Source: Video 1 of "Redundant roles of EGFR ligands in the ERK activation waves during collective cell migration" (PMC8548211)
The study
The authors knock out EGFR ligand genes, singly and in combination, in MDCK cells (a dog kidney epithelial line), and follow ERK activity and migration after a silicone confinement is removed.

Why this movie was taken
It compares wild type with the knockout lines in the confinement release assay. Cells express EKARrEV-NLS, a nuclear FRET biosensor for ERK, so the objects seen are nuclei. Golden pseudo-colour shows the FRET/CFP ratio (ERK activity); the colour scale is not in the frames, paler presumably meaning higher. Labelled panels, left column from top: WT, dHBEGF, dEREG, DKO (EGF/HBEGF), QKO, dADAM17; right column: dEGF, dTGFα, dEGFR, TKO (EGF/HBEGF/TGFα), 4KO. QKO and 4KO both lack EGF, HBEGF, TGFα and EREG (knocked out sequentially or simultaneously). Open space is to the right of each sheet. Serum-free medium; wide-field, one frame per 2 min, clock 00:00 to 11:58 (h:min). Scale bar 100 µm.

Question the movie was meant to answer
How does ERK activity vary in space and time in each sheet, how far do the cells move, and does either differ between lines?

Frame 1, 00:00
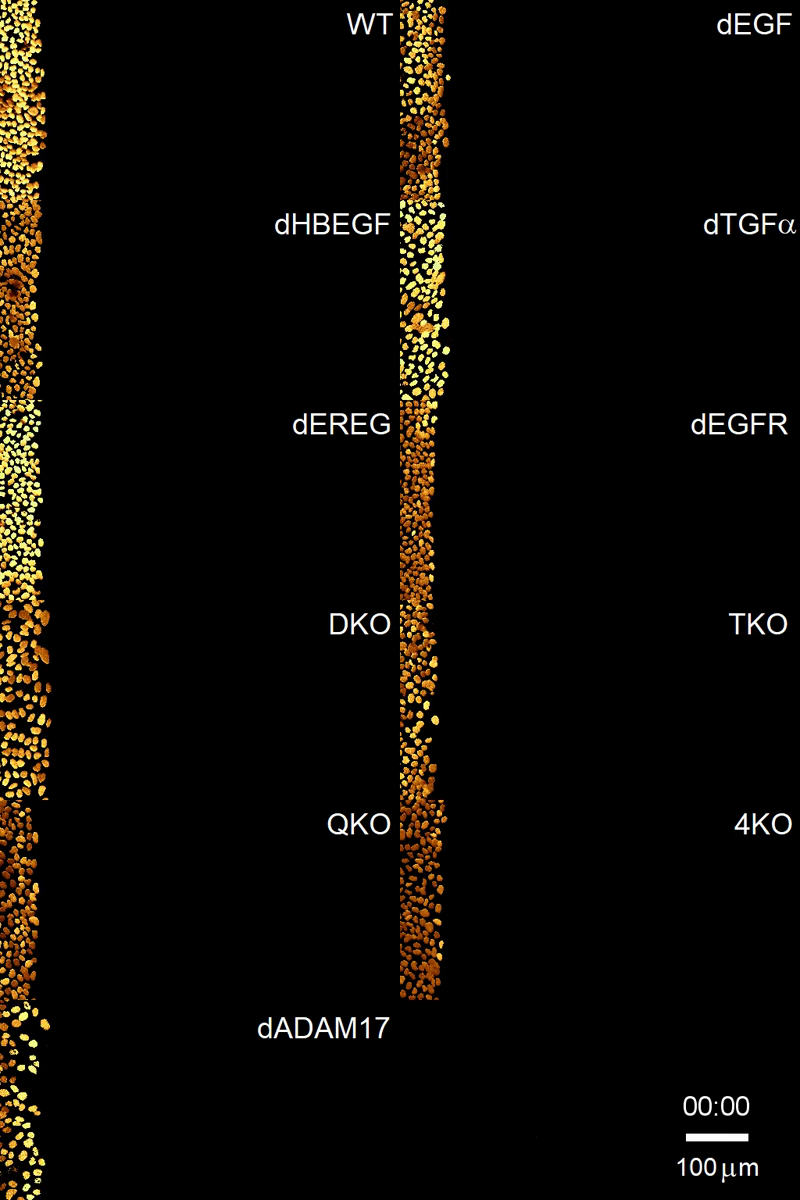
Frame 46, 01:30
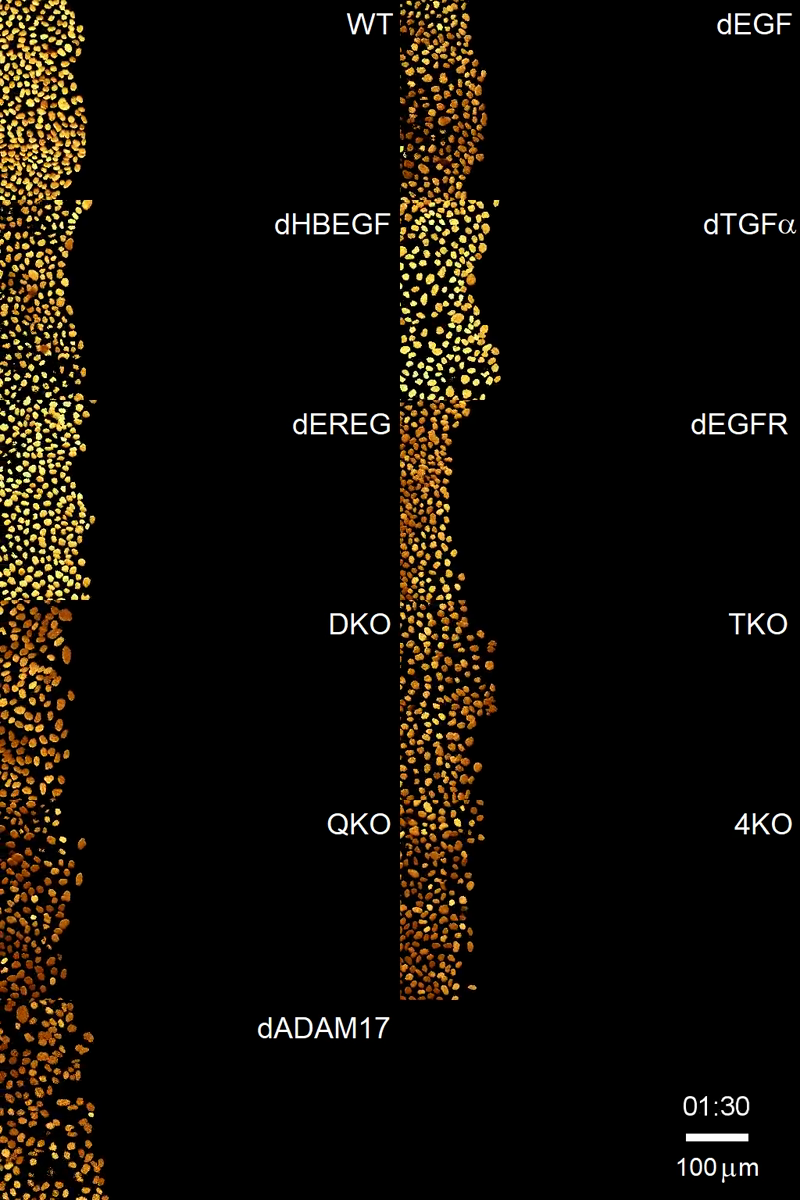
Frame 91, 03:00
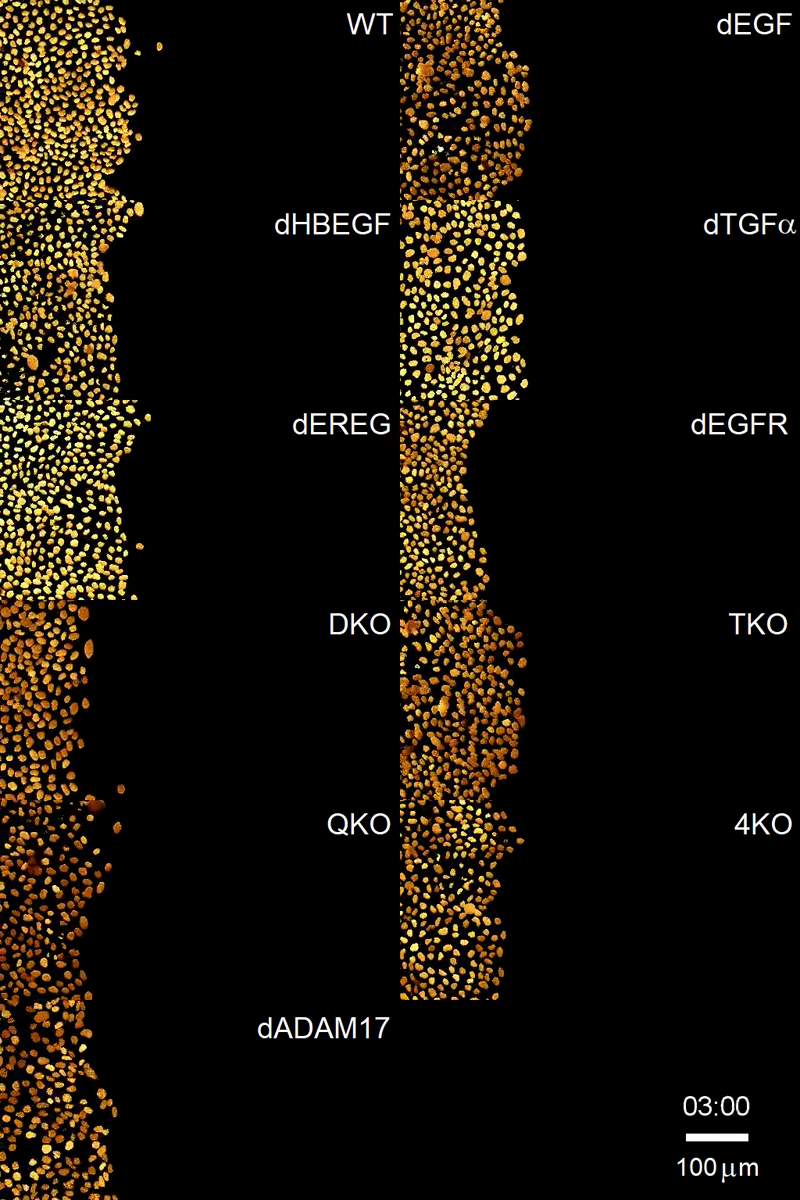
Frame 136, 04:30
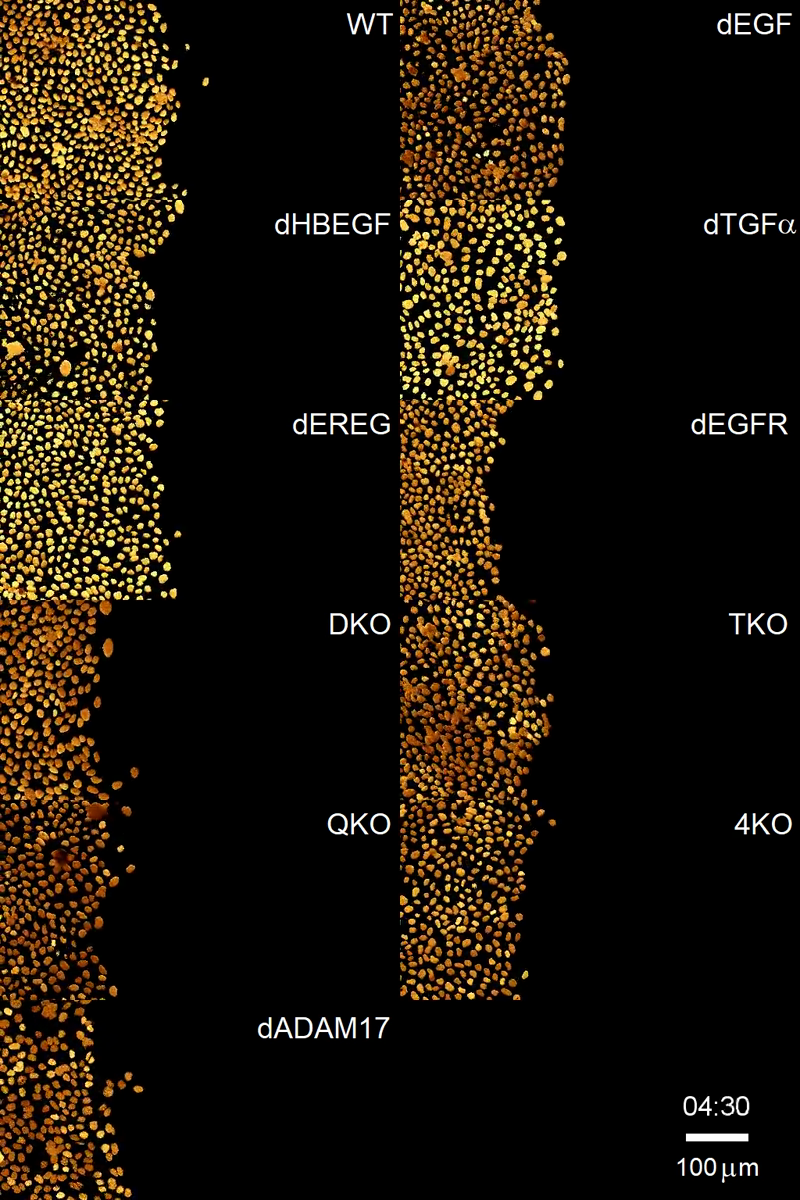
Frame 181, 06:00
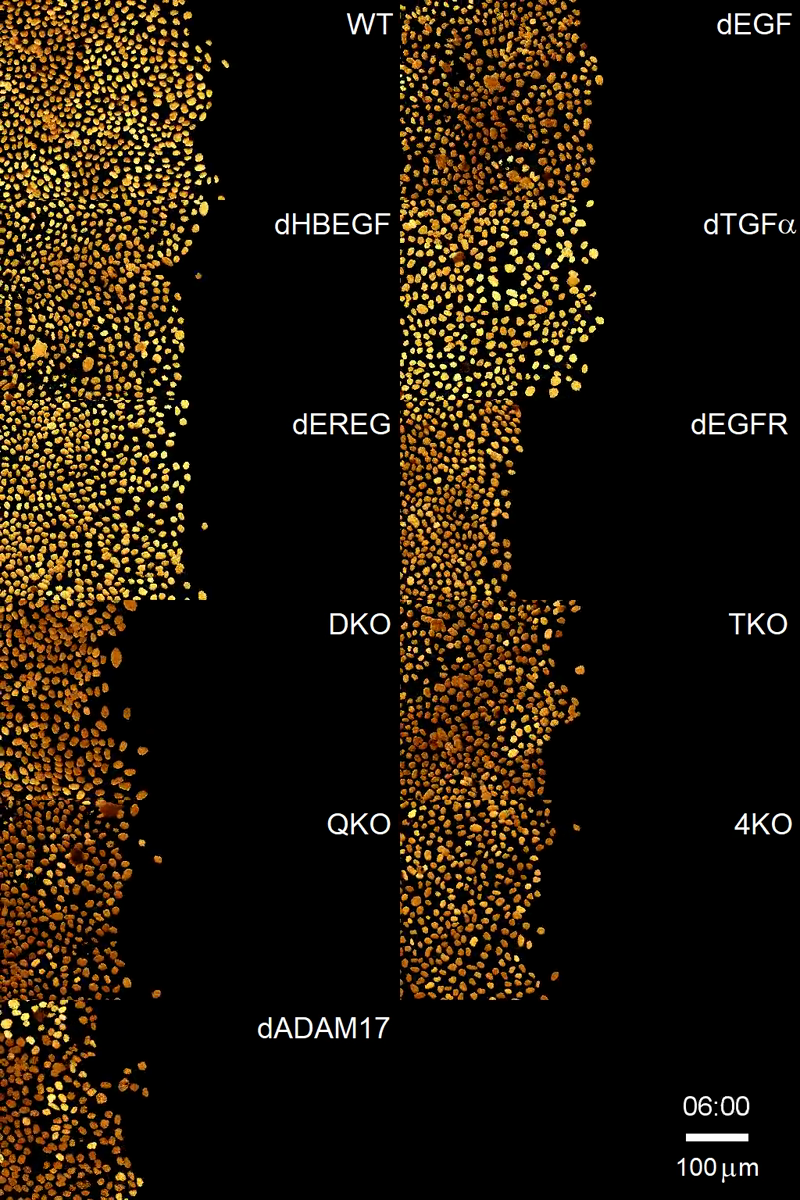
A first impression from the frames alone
An immediate ERK rise confined to the edge row does not need EGFR. Frames: in dEGFR the outermost nuclei are clearly more ERK-active than the interior at 00:00, and some margin nuclei are still pale at 00:20-00:40. The interior stays low for over an hour. QKO, 4KO and dHBEGF also start with raised edges. Inference: release has two separable parts, a cell-intrinsic edge response (loss of neighbours, spreading, calcium or damage) and an EGFR-dependent transfer inward. dEGFR may isolate the first.

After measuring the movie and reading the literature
Edge ERK rise without EGFR spreads inward late
In one filmed sheet of kidney cells lacking EGFR, the outermost cells had higher ERK activity than the cells behind them for about the first hour and a half, after which the inner cells caught up, so the signal was neither shown to be immediate nor limited to the edge.

What cannot be tested comes first. Filming began 30 minutes after the insert was removed and no earlier frame exists, so 'immediate' and 'caused by release' are unproven. EGFR-knockout cells appear in one field of one clone, and no inhibitor was used.

Within that field the edge difference is real. Outermost nuclei exceed the interior's 90th percentile in 5 of 9 cases at the first frame, 7 of 10 at 20 minutes, 6 of 13 at 40 and 10 of 11 at one hour, then in about 1 of 13 at two hours. All four stretches of margin show an excess, one weakly at first. It grows for about an hour. Because the same measurement later gives around zero in this sheet, and gives no excess in DKO at all, a lasting optical edge effect is unlikely. Nuclear size and spacing do not predict activity among the inner dEGFR nuclei.

The claim that the rise stays at the edge fails. Inner rows reach half their rise at 72-92 minutes in 4 of 4 stretches, in strict outside-in order in 3 of 4, and all rows are equal by two hours. So knockout of EGFR does not isolate an edge-only response. Compared with WT and three single-ligand knockouts, where the matching inner row responds at 16-60 minutes in 16 of 16 measurable stretches, it seems to delay the inward rise. That is still one sheet against four, and slow migration could account for it.

Evidence from other lines is mixed. 4KO and dHBEGF share the early edge excess; QKO does so in part; DKO does not. 4KO in Video 3 again starts with a high edge, but it falls, and the rows behind do not respond in order. Video 4 shows none, though its start relative to release is unknown.

The best reading is that some input other than the EGFR kinase supports ERK in the first row, followed later by the interior. The input is untested. Neuregulin is plausible, since NRG1 is expressed and the authors propose it; HGF/Met and adhesion signalling also fit. Prior edge difference and peeling damage remain open, as does a delayed common response for the interior.

The nearest opened paper is the source, which states that weak leader-cell waves persist in dEGFR, QKO and 4KO and that leaders retain high ERK. All its figures were viewed; its wave measurements cover 6-9 hours and none plots early rows in dEGFR. What is left as new is a first-two-hour time course in a single sheet. A later HGF-ERK leader-cell study, recalled but not retrievable, may already explain it. Modest interest.

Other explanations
1. Edge already high inside the insert (about 17%). For: imaging begins 30 min late; 5 of 9 edge nuclei already high in frame 1. Against: the excess grows from about 35 to about 52 by 40-60 min. The decisive test, imaging before release, cannot be run.
2. Damage or calcium response to peeling the insert (about 10%). For: patchy at frame 1. Against: grows until 1 h. Untested.
3. Ratio artefact at isolated nuclei, from background or out-of-focus light (about 8%). For: wide-field, only pseudo-colour available. Against: same measure gives about zero or negative later in dEGFR and 4KO, and in DKO from the start. A MEK-inhibitor control is absent.
4. Residual EGFR activity (about 5%). For: single clone. Against: frameshift in the catalytic-domain exon, both alleles sequenced.
5. For the later interior rise: delayed common response to medium change instead of transfer. Against: outside-in order in 3 of 4 stretches. For: Video 3 4KO is NOT in order (15-46 um at 102 min, 62-116 um at 48 min, 154-270 um at 102-114 min). Not excluded.

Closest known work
PMC8548211 (opened, source) is nearest: weak leader-cell waves persist in dEGFR, QKO and 4KO. Same: EGFR-independent, leader-originating ERK activity. Left as new: only its first-two-hours time course by row in one dEGFR sheet.
PMC4337632 (opened, passages): mouse skin wound, ERK waves parallel to the edge over about 100 um, suppressed by TAPI-1. Same: edge-origin waves; differs: no EGFR-null edge row in the passages read.
PMC12377714 (opened, passages): MDCK confinement release, leader/follower and EGFR-Ras-ERK waves; no EGFR-null edge seen.
PMC6387119 (opened, passages): review; 'tidal' ERK wave from an MDCK wound edge.
Memory only, not retrievable: Hino et al. 2022, HGF-dependent sustained ERK in MDCK leader cells, EGF-dependent waves in followers. If right, it largely pre-empts the two-part idea. A lead, not a test.

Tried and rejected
Lasting optical edge effect: rejected. Strict edge confinement: rejected. Crowding/nuclear size as driver inside dEGFR: no correlation found; the same test does detect a weak one in 4KO. Frame 1 alone: unsafe, because several lines show a shared fall over the first 10-20 min (handling or medium change likely). Nucleus segmentation drops merged nuclei (9 edge nuclei left at frame 1), so pixel profiles were used too. dADAM17 has a high edge (excess 2, 28, 48, 21) that collapses by 1 h, in a broad band. dEGFR edge foreground cover rises 0.68 to 0.85 in 30 min, suggestive of spreading, but WT does the same. Video 2 not opened: boundary assay, no free edge. Earlier claim that 4KO behaves like dEGFR narrowed: true for the edge excess and late interior rise in Video 1, not in Video 3's time course.

